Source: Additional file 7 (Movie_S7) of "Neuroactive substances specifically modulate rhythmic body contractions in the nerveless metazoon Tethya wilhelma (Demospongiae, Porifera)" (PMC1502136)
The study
The authors add chemical messengers, and substances that activate or block their receptors, to the seawater around the sponge Tethya wilhelma, an animal without nerves or muscles that is known from earlier work to contract. They follow its behaviour by time-lapse imaging and measure its projected body area.

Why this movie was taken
It is the cyclic AMP (cAMP) test on one specimen. A form of cAMP that does not cross membranes was injected into the circulating seawater of a closed, aerated chamber, not directly at the sponge. The final concentration is printed as 288 mM, possibly a unit error. The movie includes time before the application; the application period is said to be marked in the movie. Single panel, greyscale flash photographs without stain or fluorescent marker: the sponge is whitish on a black background. The clock runs from 0 to 789 min, about 3 min per frame (about 2300-fold speed). The camera may shift slightly. Scale bar 5 mm.

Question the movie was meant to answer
Does the sponge's body shape, size or activity over time differ between the periods without and with extracellular cAMP, and if so, how, when and where on the body?

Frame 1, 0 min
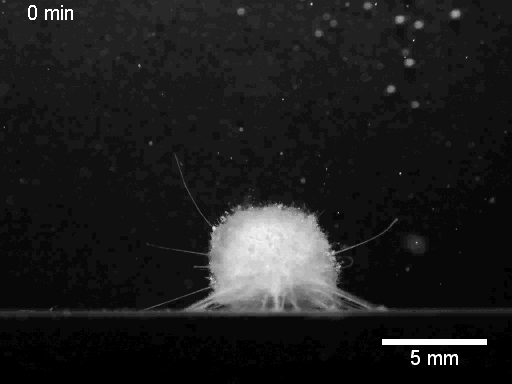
This *Tethya wilhelma* is a roughly globular demosponge, about 6 mm wide, held to the substrate by a fan of basal strands. Thin body extensions reach into the water from its flanks; in this genus such filaments can serve attachment, movement or budding. Inside, as known from other work, flagellated choanocytes drive water from small surface pores through canals and out of an osculum, while silica spicule bundles radiate to the surface. Without nerves or muscles, the sponge contracts its whole body rhythmically, probably through contractile pinacocytes that line the canals and cover the surface. Contraction narrows the canals and expels water, so projected area falls; re-expansion refills them.

The experiment asks whether cAMP, usually a messenger inside cells, alters this rhythm from outside. Because this form does not cross membranes, any response would point to a surface receptor, or to a breakdown product such as adenosine.

No application mark is visible, so this is presumably the untreated baseline. The body looks full and broad, with a finely bristled surface and no obvious osculum in this side view, which would suit an expanded or only mildly contracted state. One frame cannot settle the phase; the sponge's own later size changes must provide the reference.

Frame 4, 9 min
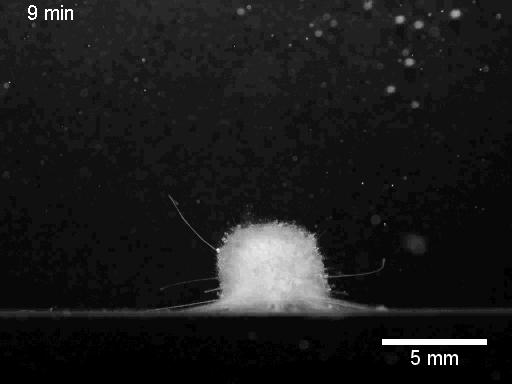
The sponge is contracting as a whole, which supports the earlier reading that it began expanded. Over 9 minutes the body narrows from about 6 to 5 mm and its top drops by almost 1 mm, while the substrate stays in place, so this is not camera shift. Shrinkage is slight in the first 3 minutes and then speeds up, as expected if contraction recruits tissue progressively. Contractile pinacocytes are probably narrowing the canals and forcing water out, though no outflow is visible.

The body also sinks: the open spaces beneath it nearly close and the basal strands flatten. The strands may be shortening and pulling it down, or the shrinking body may simply settle on them. The flank filaments ride down with their insertions, so much of their movement looks passive.

With no application mark visible, this is presumably a spontaneous baseline contraction, and it warns that a later contraction alone would not demonstrate a cAMP effect.

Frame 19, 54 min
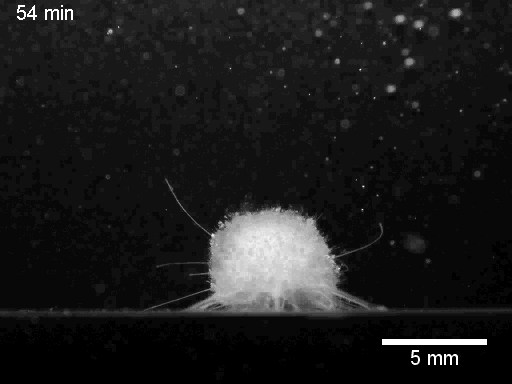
The sponge finishes contracting and then re-expands, completing most of one cycle. It keeps shrinking past 9 minutes and is smallest near 12 to 15 minutes, about 4.9 mm wide, with its projected area down by about 30%. By 18 to 24 minutes it is already widening, and by 54 minutes it is again about 6 mm wide. Growth is brisk until about 39 minutes, then nearly levels off, with the top still a little below its starting height.

Expansion is thus slower than contraction, as known for this species. The pinacocytes are probably relaxing while choanocyte pumping and elastic recoil of the skeleton and matrix refill the canals; none of these is visible directly.

The body also lifts, and the basal strands steepen and reopen the spaces beneath it, so the earlier sinking was reversible. Flank filaments mostly rise with their insertions, but one also bends and curls near its tip, through its own activity or water movement.

Still no application mark is visible, so this probably provides the baseline contraction-expansion cycle for comparison with cAMP.

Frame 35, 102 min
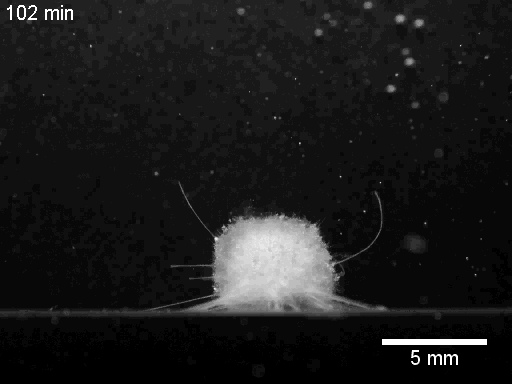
The sponge holds its expanded state for about 40 minutes and then starts a second whole-body contraction. Body width and height barely change from 54 to 93 min, so refilling was essentially complete by 54 min. By 102 min the body has narrowed by about 0.5 mm, its top has dropped about 0.3 mm, and the basal strands have flattened again. The long rest and abrupt onset resemble the first contraction, roughly 95 minutes earlier, and suggest a recurring trigger that recruits the contractile pinacocytes together; its nature is not visible.

The flank filaments behave less uniformly. One repeatedly hooks and straightens during the plateau, then reaches higher while the body sinks, so body contraction does not simply drive it. Two opposite filaments look shorter. Bending, turning out of view or true length change could explain both.

With no application mark visible, this second contraction is presumably also spontaneous, giving a provisional baseline interval.

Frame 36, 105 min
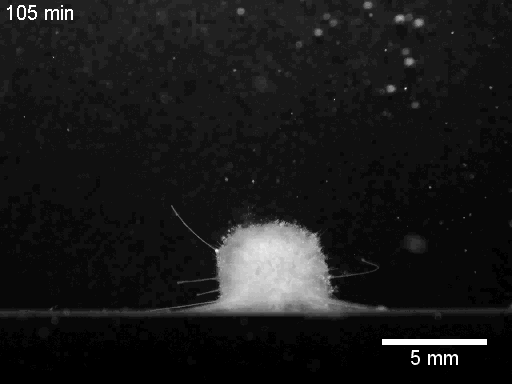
The second contraction is now in a fast phase, with the contractile pinacocytes probably shortening together and squeezing water from the canals. In 3 minutes the body narrows by about 0.4 mm, to roughly 5.2 mm, approaching the first contraction's minimum of 4.9 mm.

The body also settles: filament insertions on both flanks drop about 0.6 mm, and the basal strands flatten until the spaces beneath nearly close. The top falls only about 0.3 mm and becomes more domed, so the sponge is not simply sinking as a rigid unit. The narrowing flanks may be displacing tissue upward, although a slight tilt could look similar.

One flank filament swings from upright to nearly horizontal and folds back. Its tip drops about 3 mm, far more than its insertion, so sinking alone cannot explain this; active bending or a local current could.

With no application mark visible, this still looks like spontaneous baseline activity.

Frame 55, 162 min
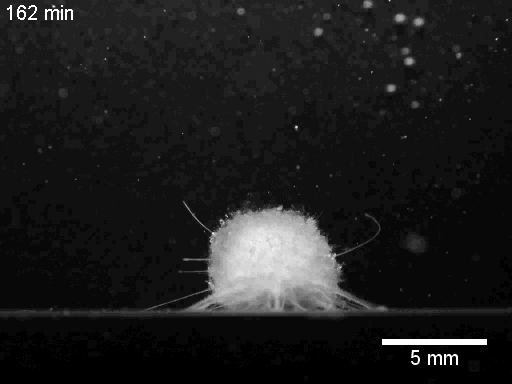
The sponge reaches the end of its second contraction and re-expands, completing another cycle much like the first. The body is narrowest near 114 min, at about 4.8 mm, some 100 minutes after the first minimum. It then widens to about 6 mm, quickly until about 144 min and only slightly afterward. The pinacocytes are probably relaxing while the canals refill, and the similar depth and recovery time suggest a stable rhythm.

Recovery may not be uniform. At 114 min the upper body is still narrow and the sponge tapers upward, yet the lower flank filaments have already risen about 0.6 mm. The base thus seems to lift before the top swells, perhaps as basal strands release tension or lower canals refill first. By 162 min the strands are steep and the spaces beneath are open.

One flank filament repeatedly rises and droops during this smooth expansion, again apart from the body cycle. With no application mark visible, this still reads as baseline.

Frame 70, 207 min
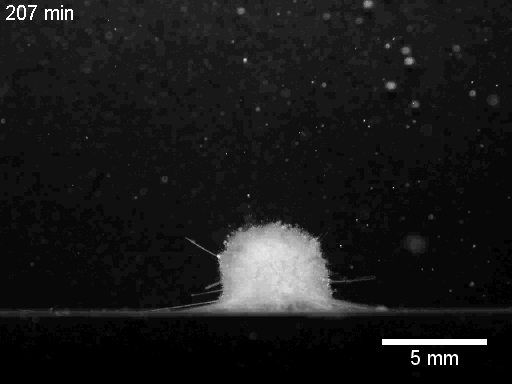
The sponge holds its expanded state until about 192 min, then begins a third whole-body contraction, roughly 100 minutes after the second and so on the same rhythm. By 207 min the body has narrowed from about 6.3 to 5.3 mm, still above the earlier minima, and the basal strands lie almost flat, closing the spaces beneath it.

Onset may be local. At 198 min one flank already draws in and its filament insertion sinks about 0.2 mm, while the opposite flank hardly moves. Contraction may therefore start there and spread through the pinacocytes, although a slight tilt could look similar.

The long opposite filament reaches up by 192 to 198 min, then lies nearly horizontal at 207 min, its tip dropping about 5 mm against 1.2 mm for its insertion. It made a similar reach and fall around the second contraction, so my earlier view that it moves apart from the body cycle was too strong.

With no application mark visible, the preserved timing still suggests baseline.

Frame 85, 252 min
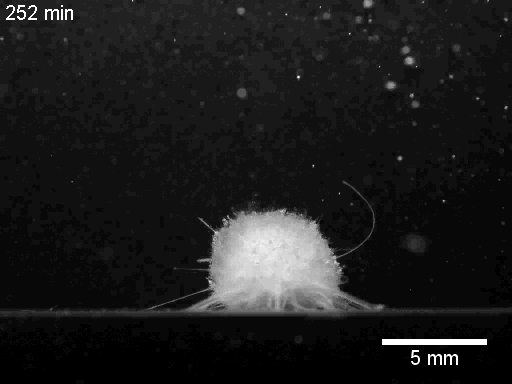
The sponge ends its third contraction and refills, again showing the same cycle. The turning point falls between 207 and 216 min, about 95 to 100 minutes after the second minimum. Width returns from 5.2 to about 6 mm by 228 to 237 min and then gains little, so relaxation of the pinacocytes and canal refilling still seem to follow the earlier time course.

The base again recovers first. At 216 min the basal strands already lift and the left flank's upper filament insertion has risen 0.5 mm, while the top is no higher than at 207 min and the body tapers upward. This repeat makes regional recovery more likely than a chance tilt.

The long filament hooks upward, droops at 222 min, then unfurls into an arc above the body as expansion slows. The upper filament on the opposite flank looks nearly halved, from about 1.9 to 1.1 mm; it may be retracting, turning out of view or being partly covered by the swelling flank.

No application mark is visible, and nothing here departs from the presumed baseline.

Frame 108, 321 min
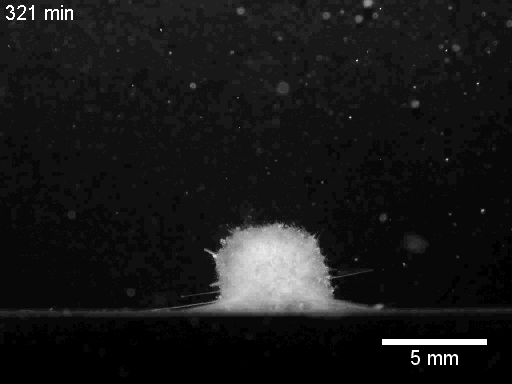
The sponge stays fully expanded for about an hour, then begins a fourth whole-body contraction. Its outline barely changes from 252 to 297 min. By 309 min the top and left flank have sunk about 0.2 mm, and by 321 min the body has narrowed from about 6.3 to 5.5 mm and the basal strands lie flat. Slow onset followed by fast shrinkage again suggests progressive recruitment of contractile pinacocytes.

The contraction itself looks familiar, but it comes late: onset is about 105 to 115 minutes after the third, against roughly 95 to 100 before. Because only the resting phase has lengthened, the trigger may be delayed while the contractile machinery works normally. Without an application mark, ordinary variability is as likely as cAMP.

The long filament hooks and straightens repeatedly during the rest, then lies nearly horizontal in contraction, as before. The opposite upper filament shortens further, to about 0.6 mm; because this begins while the body is still, retraction or turning now seems likelier than covering by a swelling flank.

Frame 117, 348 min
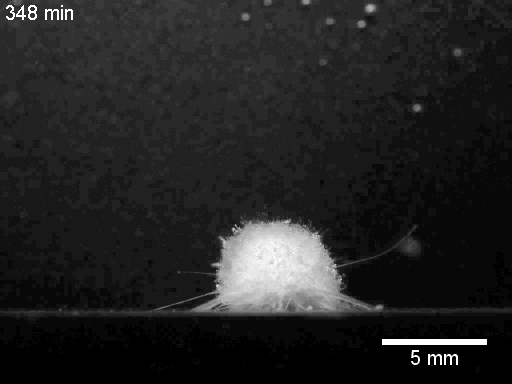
The sponge reaches the end of its fourth contraction and refills, so the late cycle still ends normally. The body is narrowest at about 324 to 330 min, near 5.1 mm, then widens to about 6 mm by 348 min as the pinacocytes probably relax and the canals refill. The minimum comes roughly 110 to 120 minutes after the third, confirming that the interval lengthened. Depth matches earlier cycles, and refilling is at most slightly slower.

The base leads again: by 330 min the basal strands and lower flank filaments have lifted, while the upper body is still narrow and tapered. The opposite upper filament is by now a short, thick stub, as retracting tissue would become.

From 345 min suspended particles almost vanish, so water circulation has probably been stopped for handling; no application mark is shown yet. The long filament, until then folding back and hooking, straightens outward as the water clears. Its restless bending may therefore be largely passive, driven by the current. The delayed contraction and most of the recovery preceded this handling, making the delay spontaneous; the next cycle becomes the critical test.

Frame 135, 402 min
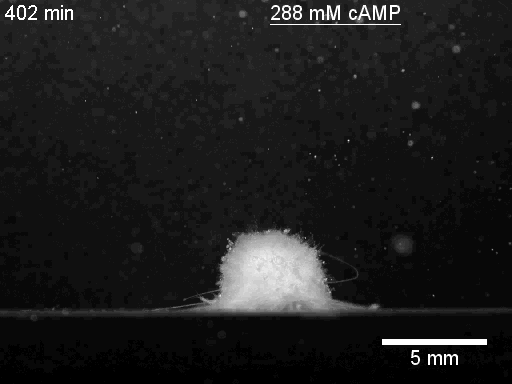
The sponge enters a fifth whole-body contraction, the first under cAMP, whose mark appears at 369 min. It is about 6.3 mm wide by 366 min, but refilling then stalls: through 387 min its projected area stays about 9% below earlier rested states, where it had still been growing at this stage. By 402 min it has shrunk to about 5.1 mm, with its basal strands flat. At 393 min the shoulder and flank opposite the long filament draw in first, strengthening the evidence that contraction can start there and spread through the pinacocytes.

Onset comes about 80 to 85 minutes after the fourth and some 20 minutes after the mark, the shortest interval so far. Extracellular cAMP may have advanced the trigger, but the timing also fits the original schedule after one late cycle. Mechanical stimulation is possible too: the water stays clear of particles until 366 min, particles return with the mark as circulation probably restarts, and by 372 min a clump of debris lodges beside the flank that later leads.

The long filament lies outstretched and almost still in the clear water, then rises about 3 mm and hooks again at 369 min. Its bending is thus probably driven by the current.

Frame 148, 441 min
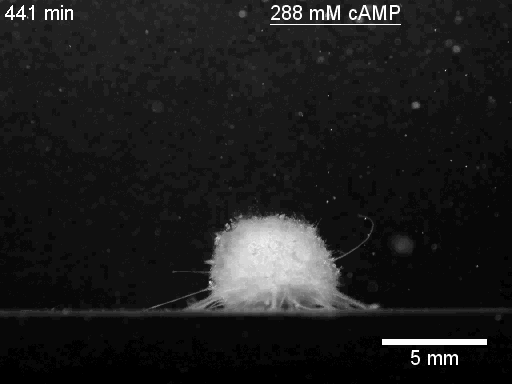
The sponge turns from its fifth contraction and re-expands with cAMP still marked, so the contractile tissue can relax in its presence, but refilling is incomplete. Width stays near 5.0 to 5.1 mm from 402 to 408 min and reaches about 6 mm by 429 min. Growth then almost stops: by 441 min the projected area is about 8% smaller, and the top 0.2 to 0.3 mm lower, than at the same stage of untreated cycles. The fully contracted size matches earlier minima, arguing against a change in contractile force. Some contractile tone may instead persist in the canal walls, or pumping may refill them less; disturbed water could contribute. The minimum also comes early, about 75 minutes after the fourth, so the trigger remains another possible target.

The base does not clearly lead this time: at 408 min the top has risen about 0.2 mm while the basal strands remain flat, so base-first recovery is not a fixed sequence. The strands steepen from 414 min.

The long filament unfolds from the flank as the body swells, stands up by 420 min and hooks at its tip by 441 min, as in untreated cycles.

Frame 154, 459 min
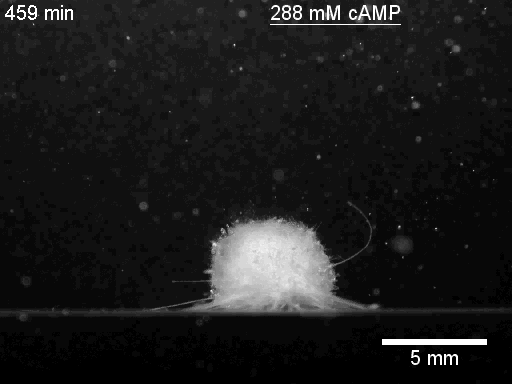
The sponge begins a sixth whole-body contraction unusually soon, so its trigger now appears to be firing earlier under cAMP. The body stays almost still until about 453 min, but in a smaller rested state than before cAMP, about 10% below the untreated projected area. By 459 min it has narrowed by about 0.2 mm, its top has dropped about 0.2 mm and the basal strands have flattened. At 456 min insertions on both flanks sink together by 0.1 to 0.2 mm, so neither side leads and the one-sided start seen earlier is not obligatory.

Onset comes only about 65 minutes after the fifth, and rest lasts roughly 20 to 25 minutes rather than 40 or more. This second short interval weakens my idea that the fifth contraction merely returned to the original schedule. Extracellular cAMP, or adenosine formed from it, may be advancing the trigger through surface receptors; lingering disturbance or natural variability remains possible.

The long filament rises about 2 mm above the body at 447 min, curls down within 3 minutes and arches again, mostly while the body is still, so current rather than the body cycle probably moves it here.

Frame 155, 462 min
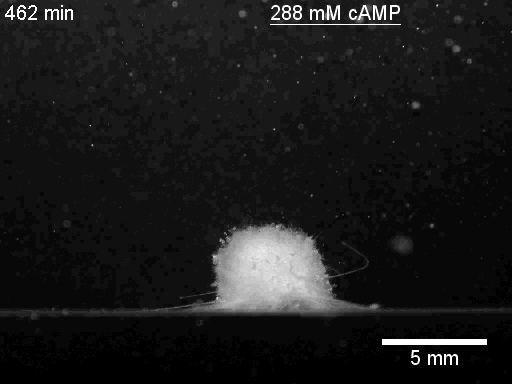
The sixth contraction has reached its fast phase and spread through the whole body, so the early trigger under cAMP still produces a full-speed response. In 3 minutes the body narrows from about 5.9 to 5.5 mm, much like the fast step of the second contraction before cAMP. The contractile pinacocytes probably still shorten together and expel canal water normally; with less water held at the start, less is available to expel.

Filament insertions on both flanks sink by similar amounts, continuing the even onset. The top falls only about 0.3 mm while the basal strands flatten and their spaces nearly close. This repeats the second contraction, making inward-moving flanks that displace tissue upward likelier than a chance tilt.

The long filament bends more sharply and its tip drops about 2 mm, more than sinking alone explains. A water current probably contributes, though active bending is not excluded, and it again falls as the body contracts.

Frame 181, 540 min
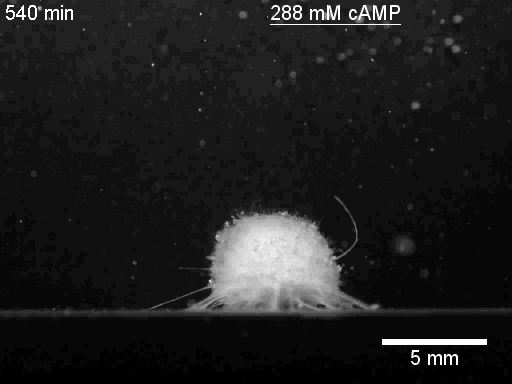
The sponge ends its sixth contraction and refills, but again only partly under cAMP. It is smallest at 471 to 474 min, near 4.9 mm and close to untreated minima. Width reaches about 5.7 mm by 489 min and 6 mm by 501 to 513 min, then barely changes. Even after more than an hour, at 540 min, its projected area is about 9% below untreated rested states and its top about 0.3 mm lower. The sponge thus contracts to the usual size but does not swell fully, so this contraction spanned only about 20% of the body area rather than 30%. Residual pinacocyte tension or weaker refilling could explain it.

At 474 min the basal strands and the lower filament opposite the long one have already lifted while the upper body is narrow and tapered. Base-first recovery thus returns, common but not obligatory.

No seventh contraction is evident by 540 min, over 80 minutes after the sixth began. The 65-minute interval is therefore not being sustained: the trigger advance may be transient, or the rhythm merely irregular.

The long filament alternately folds and reaches upward while the body swells smoothly or rests, as expected if the current moves it.

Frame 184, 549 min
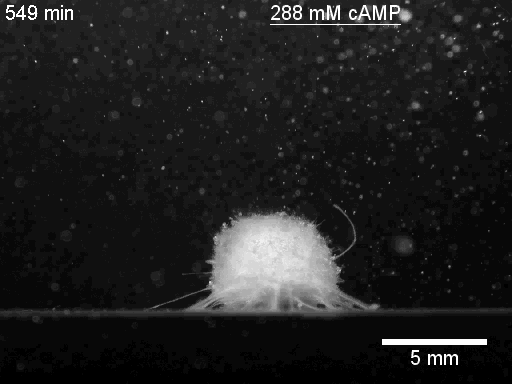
The sponge is probably starting its seventh contraction, again from the flank opposite the long filament. Body width and the far flank barely change, but by 546 min the filaments on the leading flank begin to sink, and by 549 min the upper one's insertion is about 0.2 mm lower and the shoulder has drawn in slightly. This matches the local onset seen before, when contractile pinacocytes there probably shortened ahead of their neighbours. The change is small, so fast whole-body shrinkage must confirm it.

If real, this onset comes about 90 minutes after the sixth, close to the early baseline interval despite the cAMP mark. That favours a transient advance, or plain irregularity, over a sustained one.

Particles suddenly fill the water at 549 min, densest away from the sponge, so stirring or inflow is likelier than expulsion from its canals. Because sinking began earlier, this disturbance probably did not trigger it.

The long filament bends lower, then partly rises, while its insertion stays nearly still.

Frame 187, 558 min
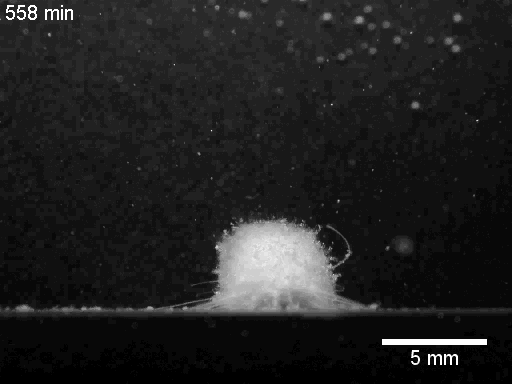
The seventh contraction is confirmed: the sponge now shrinks as a whole, so the contractile tissue has been recruited beyond the leading flank. The body narrows from about 5.9 to 5.5 mm, filament insertions on both flanks sink 0.3 to 0.5 mm, and the basal strands flatten. Progress is uneven: most of the change comes in one step by 552 min, when the top drops about 0.3 mm; the top then holds while the flanks sink a little further by 558 min. A full-speed contraction would by now be near its end, whereas this one has removed less than a tenth of the projected area, so it looks weak or slow.

The cAMP mark disappears by 555 min, so removal has probably begun. Particles thin out and grains settle at 552 min, surge again at 555 min and clear by 558 min, consistent with repeated water exchange. Slight one-sided sinking preceded this handling, but nearly all the shrinkage coincided with it, so the disturbance may have recruited the tissue or cut the contraction short.

The long filament curls down by 552 min, then partly reopens while its insertion is almost level, probably moved by the flow.

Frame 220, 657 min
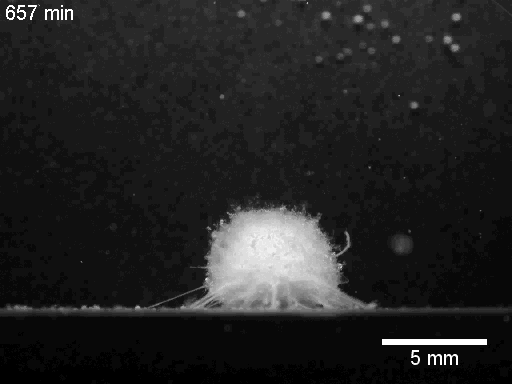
The sponge completes a shallow seventh contraction and then rests, more fully expanded, after the cAMP mark has gone. The turning point falls at about 561 to 570 min, when the projected area has fallen by only 10 to 15%, against about 30% in untreated contractions. The contractile tissue was therefore less strongly or less widely recruited, through cAMP, its removal or the water exchange. At about 570 to 576 min the basal strands and lower filament lift and the lower body widens while the upper body stays tapered, so recovery again starts at the base.

Unlike the two cycles under cAMP, refilling now goes to completion: area keeps rising until about 630 to 645 min and ends about 11% above the last rested state under cAMP, matching or slightly exceeding untreated ones. The restriction on swelling was thus reversible.

No eighth contraction is evident by 657 min, some 110 minutes after the seventh began. The rest is at least as long as most before cAMP, although the late fourth cycle shows that such delays also arise untreated.

The long filament shortens steadily from about 2.6 to 1.4 mm and thickens, so its tissue is probably retracting rather than turning out of view.

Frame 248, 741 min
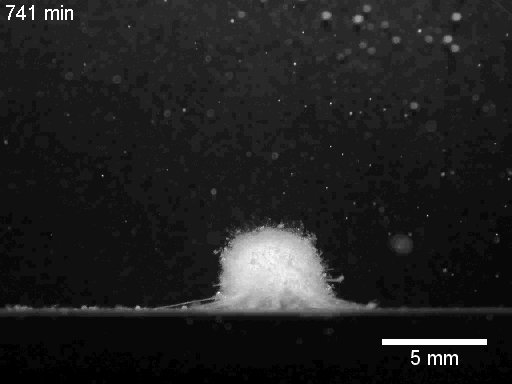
The sponge finally begins its eighth whole-body contraction after the longest rest in the movie, so the trigger was strongly delayed after cAMP exposure while the contractile machinery stayed intact. The body stays near 6.2 mm wide with steep basal strands through 726 min. By 741 min it has narrowed to about 5.2 mm, its top has dropped about 0.9 mm and the strands lie flat, so the pinacocytes again contract deeply and at normal speed after the shallow seventh. At 732 to 735 min the flank opposite the long filament sinks first, as in the third, fifth and seventh contractions.

Onset comes about 185 minutes after the seventh. A missed contraction is unlikely, because recovery takes tens of minutes. The delay far exceeds that of the untreated fourth cycle, so my earlier comparison with it was too weak. Receptor desensitization or rebound after the short cAMP cycles could explain it, but water exchange, the incomplete seventh contraction or natural variability could too.

The long filament keeps nearly the same curve through the rest while growing slightly shorter and thicker, then points outward as the body contracts. A short, stout filament should bend less in the current, so its quiet need not reflect any change in the contraction trigger.

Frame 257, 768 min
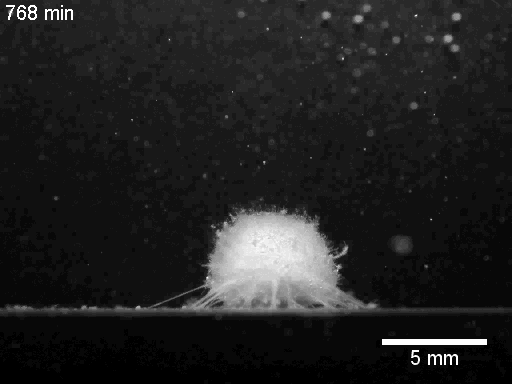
The sponge turns from its eighth contraction and refills, so the long delay before this contraction did not slow its recovery. The body is smallest near 744 min, close to the untreated minima of about 5 mm, and regains about 6 mm within some 25 minutes, slightly faster than in the untreated cycles and clearly faster than under cAMP. The contractile pinacocytes probably relax while the canals refill. With cAMP gone, both the depth of contraction and the completeness of swelling have returned, so the shallow seventh contraction and the small rested body under cAMP were temporary.

The base leads again: by 750 min the basal strands and lower filament opposite the long one have lifted about 0.4 mm, while the top is nearly level and the body tapers upward. The top rises clearly only from 756 min.

The long filament, now a short stout stalk, rises about 1 mm with its swelling flank, and its tip curls upward. With only one late contraction after exposure, no new regular interval can be established.

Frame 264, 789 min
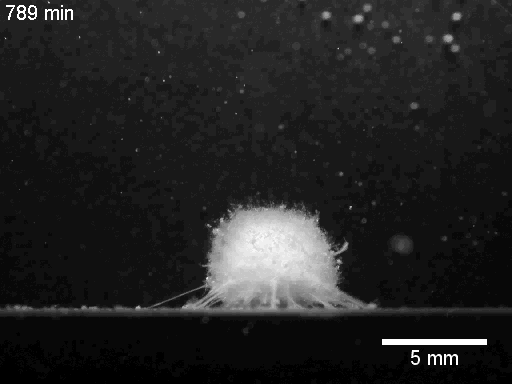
The sponge completes its eighth refilling and settles into the expanded state. Body width and basal strands barely change, while the top rises another 0.2 to 0.3 mm, mostly by about 780 min, then holds. The upper body thus fills last, consistent with the base-first recovery seen before, as the pinacocytes probably finish relaxing and the last canals refill. The long filament's tip opens slightly, then stays nearly still.

The movie ends only about 50 minutes after the eighth contraction began, too early for a ninth on the baseline schedule, so whether the rhythm recovers remains unknown. Across the recording, whole-body contraction persists and usually reaches the same minimum size. What varies is rest length, shorter under cAMP and much longer afterward, and swelling, about 10% smaller at rest under cAMP and full again now; the seventh contraction was also shallow. Extracellular cAMP may therefore act on the trigger and on canal tone, through surface receptors or via adenosine. With one specimen, few cycles, an untreated late cycle and water handling, this remains suggestive rather than demonstrated.

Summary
*Tethya wilhelma* alternates between an expanded, presumably water-filled body and brief whole-body contractions. Contractile pinacocytes probably shorten together, narrowing the canals and expelling water (canal-lining pinacocytes are the main effectors in this species, PMC4237394); relaxation, elastic recoil and choanocyte pumping probably refill them. None of these cellular steps is visible. The body narrows from about 6 to 5 mm, settles onto flattening basal strands, then recovers over some 25 to 40 minutes and rests.

Contractions began near 0, 98, 197, 307, 389, 457, 547 and 735 min. The first four preceded the cAMP mark, present from 369 to 552 min. Onset intervals ran at about 95 to 110 minutes before it, about 80 to 85 across its appearance, 65 and 90 under it, and nearly 190 after its removal. Most contractions reached the same minimum size, about 30% below the untreated rested area. Under cAMP, however, the rested body stayed about 10% smaller, and the seventh contraction, during the water exchange, was shallow (10 to 15%). Full swelling returned after removal. The movie ended with the sponge expanded at 789 min, leaving any return to the original rhythm unknown.

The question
The movie answers the question partly. Size and timing differ; no distinct contracted shape or contraction site appears. Refilling stalled as the mark appeared and stayed incomplete until removal (at 441 and 540 min the top was 0.2 to 0.4 mm lower than in untreated rests), then completed by about 630 min. The fifth and sixth contractions, near 389 and 457 min, came early, while the seventh, near 547 min, was close to the baseline interval. The expanded rest from about 591 to 726 min is the clearest departure in timing. Raised canal tone with a transient trigger advance, then a rebound delay, is possible. But water handling brackets the exposure: particles vanished at 345 to 366 min, returned with the mark, and surged at 549 to 555 min. One specimen, few cycles, a late untreated fourth cycle and no vehicle control prevent attribution to cAMP.

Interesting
1. The flank filaments dwindle. Several are long at 0 min, shorter at 162 min, and mostly stubs or gone by 789 min. They thicken as they shorten, so the sponge is probably retracting the thin tissue that surrounds their spicule bundles (structure: PMC2749020); turning out of view or breakage fits less well. It began before cAMP, so cAMP need not explain it. Two-angle imaging with labelled filament tissue and untreated controls would test it. Their bending is probably mostly passive: the longest lay outstretched and nearly still while the water was clear of particles (348 to 366 min).

2. Four of eight contractions start at the flank opposite the long filament (198, 393, 546 and 732 min). Others start on both flanks together (457 min) or slightly earlier on the long filament's flank (96 to 102 min). A preferred but not obligatory pacemaker region could spread activation through the pinacocytes. My confidence is low to moderate, because tilt could mimic small leads. Multi-angle displacement maps, then local ablation or stimulation, would test it.

3. The base usually lifts before the upper body widens (114, 216, 330, 474, 576 and 750 min), but not clearly at 408 min. Lower canals may refill first, or basal strands may release tension. The pattern is fairly reliable, its mechanism uncertain. Canal imaging during refilling and cutting selected strands could separate these explanations.

